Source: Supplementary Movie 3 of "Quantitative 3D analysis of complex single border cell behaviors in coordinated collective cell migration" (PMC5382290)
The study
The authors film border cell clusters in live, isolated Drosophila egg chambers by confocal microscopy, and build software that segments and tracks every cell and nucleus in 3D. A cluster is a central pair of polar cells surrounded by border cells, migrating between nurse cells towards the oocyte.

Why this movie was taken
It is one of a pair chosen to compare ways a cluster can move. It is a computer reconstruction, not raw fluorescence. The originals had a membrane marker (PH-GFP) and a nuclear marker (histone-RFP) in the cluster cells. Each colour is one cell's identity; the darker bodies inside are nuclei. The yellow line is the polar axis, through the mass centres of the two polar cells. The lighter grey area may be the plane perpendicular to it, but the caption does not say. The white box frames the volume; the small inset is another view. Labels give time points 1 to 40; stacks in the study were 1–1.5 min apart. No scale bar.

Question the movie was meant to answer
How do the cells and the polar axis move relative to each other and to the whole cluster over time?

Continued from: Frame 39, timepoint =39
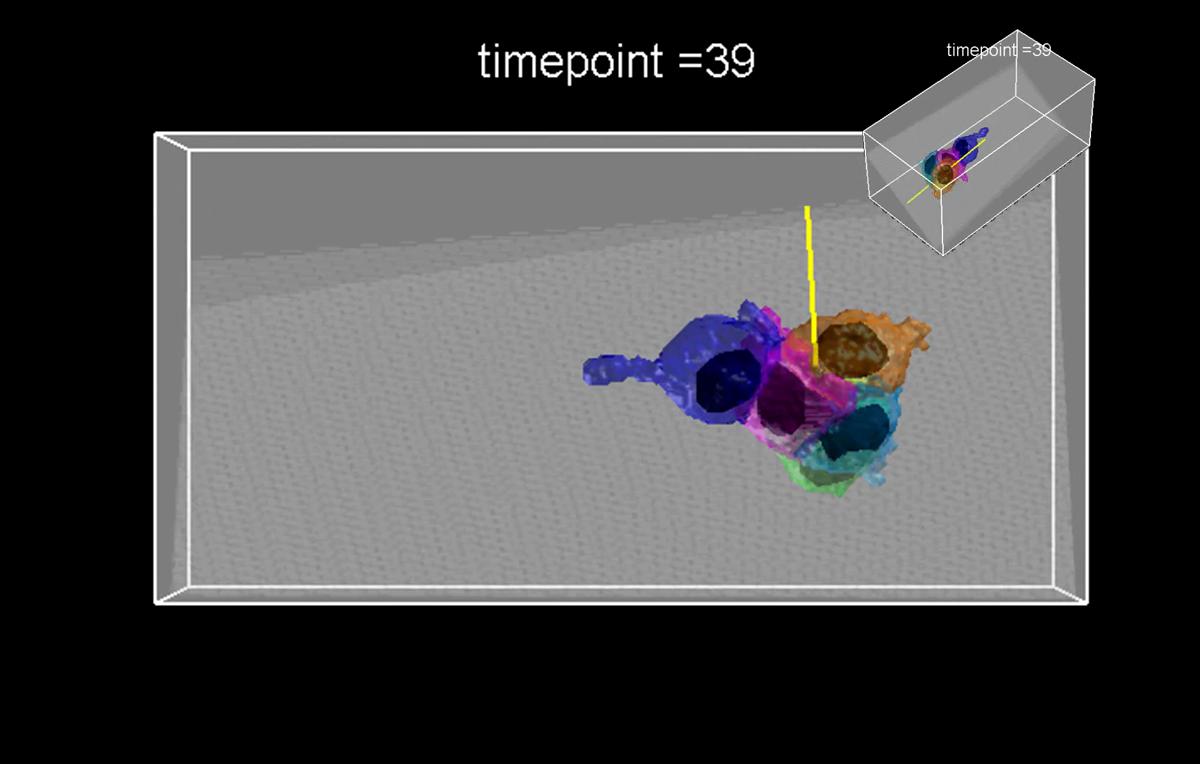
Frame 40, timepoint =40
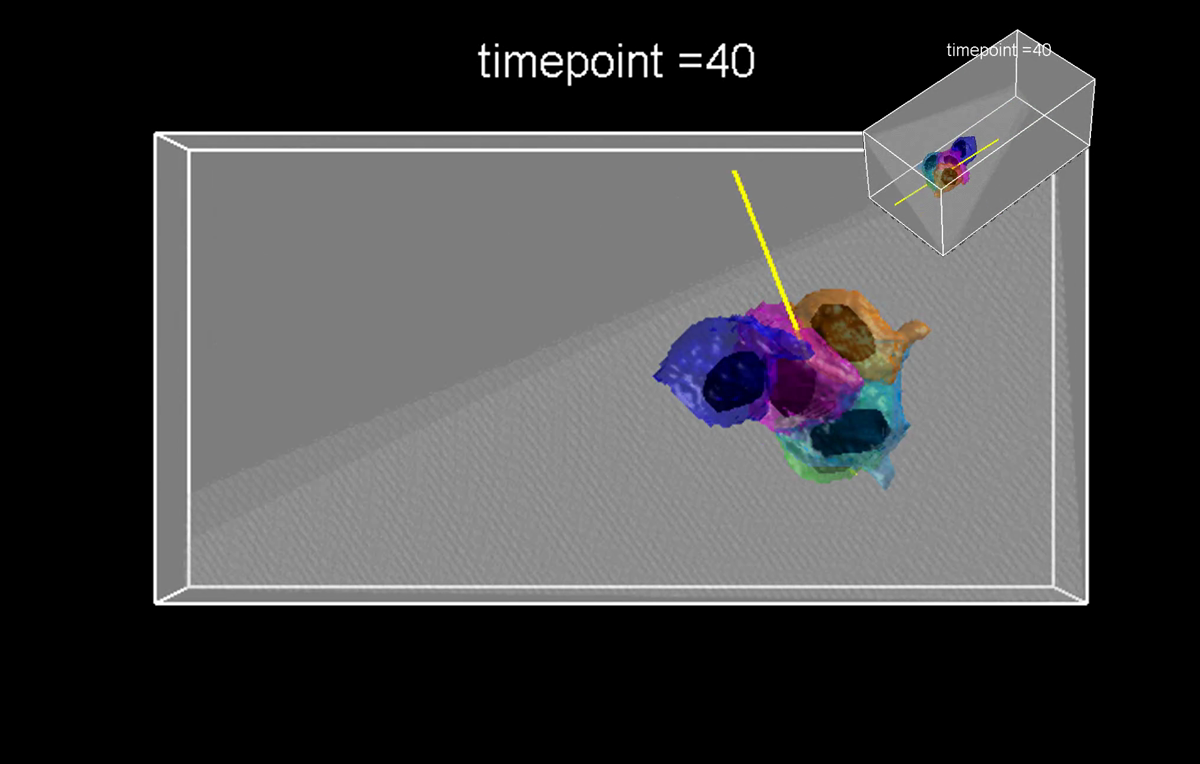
The rear cell gives up its tail again while the cluster makes almost no forward progress. The knobbed thread, nearly a nuclear width long, shrinks in one step to a short point, but the rear nucleus advances only about a tenth of its width. A tail that collapses with so little movement of the cell body probably held little tension and was a brief probe. The rear cell also extends a thin forward lip over the flank cell, suggesting that contacts between them still slip.

The leader now reaches along the cluster's front to the base of the central cell's process, which has become a narrow finger. This weakens my time point 39 reading of a completed handover: the two cells share the front, and their segmented boundary may be uncertain.

The polar axis turns about 20° in this view and lengthens crosswise, undoing much of the last reversal. The central and flank nuclei shift slightly toward the central cell's side, but the leader's nucleus barely moves, so the core again rocks with only loose coupling to its neighbours.

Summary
A border cell cluster migrates as an adhesive group. From other work, polar cells keep the outer cells motile through Unpaired, while Rac-driven protrusion and E-cadherin traction on nurse cells supply movement. Here the cluster shuffled in place until about time point 2, then glided. By 40, the rear nucleus had advanced roughly five nuclear widths, but the leader's less than four, so the cluster became compact.

The first leader kept the front until about 38, remodelling its protrusions through forks (13), a favoured side lobe (15–17) and broad fronts (26). The core rocked by 10–15° a step at 4–10, then rolled farther by 13–18 and slowly came back. Meanwhile the flank cells slipped around one another (21–26). The outer cells rolled again from about 31 while the polar axis repeatedly reversed. The rear cell shot out a thin tail backward and withdrew it three times (29, 32–33, 39). The leader wrapped beneath the central cell at 36–38, and at 39–40 it was displaced sideways and shared the front with that cell, while progress nearly stopped.

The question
The cluster mainly translates, and its polar axis rocks instead of spinning. Combining the two views, the axis turns by about 12° per time point, drifts from crosswise (8) through our line of sight to lean the other way, reaches roughly 80° from its start at 18, then returns to within about 10° of it by 40. It never completes a turn. In a companion movie the authors place this cluster beside a rotating one, state that its axis "does not spin much in running mode", and label the grey area as the polar plane. By the same estimate the rotating cluster's axis turns about 21° per time point.

The running core is still not rigid. Outer cells sometimes turn with the axis (13, 29–31), but elsewhere slip or move oppositely (21, 33, 39), and by 40 their arrangement differs from time point 1 although the axis has nearly returned. Angles remain uncertain because the axis often points almost at us, and close polar cells magnify segmentation errors. One cluster of each kind shows a difference in degree, not its cause.

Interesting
1. The leader moves sideways beneath the central cell from 36 as progress stalls (38–40). Loss of leadership may slow the cluster, or arriving at tight nurse-cell junctions may cause both. I am fairly sure of the displacement, because the authors' separate reconstruction of this leading cell shows it too, and unsure of the cause. Imaging a Rac FRET sensor with labelled nurse-cell membranes, then photoactivating Rac in the displaced leader, would test this.

2. Two flank cells lie on opposite sides at 8 and trade sides by 17. One returns by 33, roughly as the axis's own roll out and back would predict. The other is back by 26, when both share a side, and crosses again by 38, which a rigid roll does not explain; it probably slips around the polar pair through weak adhesion. My confidence is moderate, given hidden cells. Tracking nuclei relative to the polar pair, with E-cadherin reduced only in polar cells, would test it.

3. The rear tail looks like a rearward protrusion rather than a stuck anchor: its tip moves backward by up to about a nuclear width while the rear nucleus stays still (29, 33, 39), and it collapses within a step or two. My confidence is moderate that towing does not stretch it, low that it is a real process. Raw membrane images would exclude segmentation error, and laser cutting the tail while imaging myosin would reveal any tension.

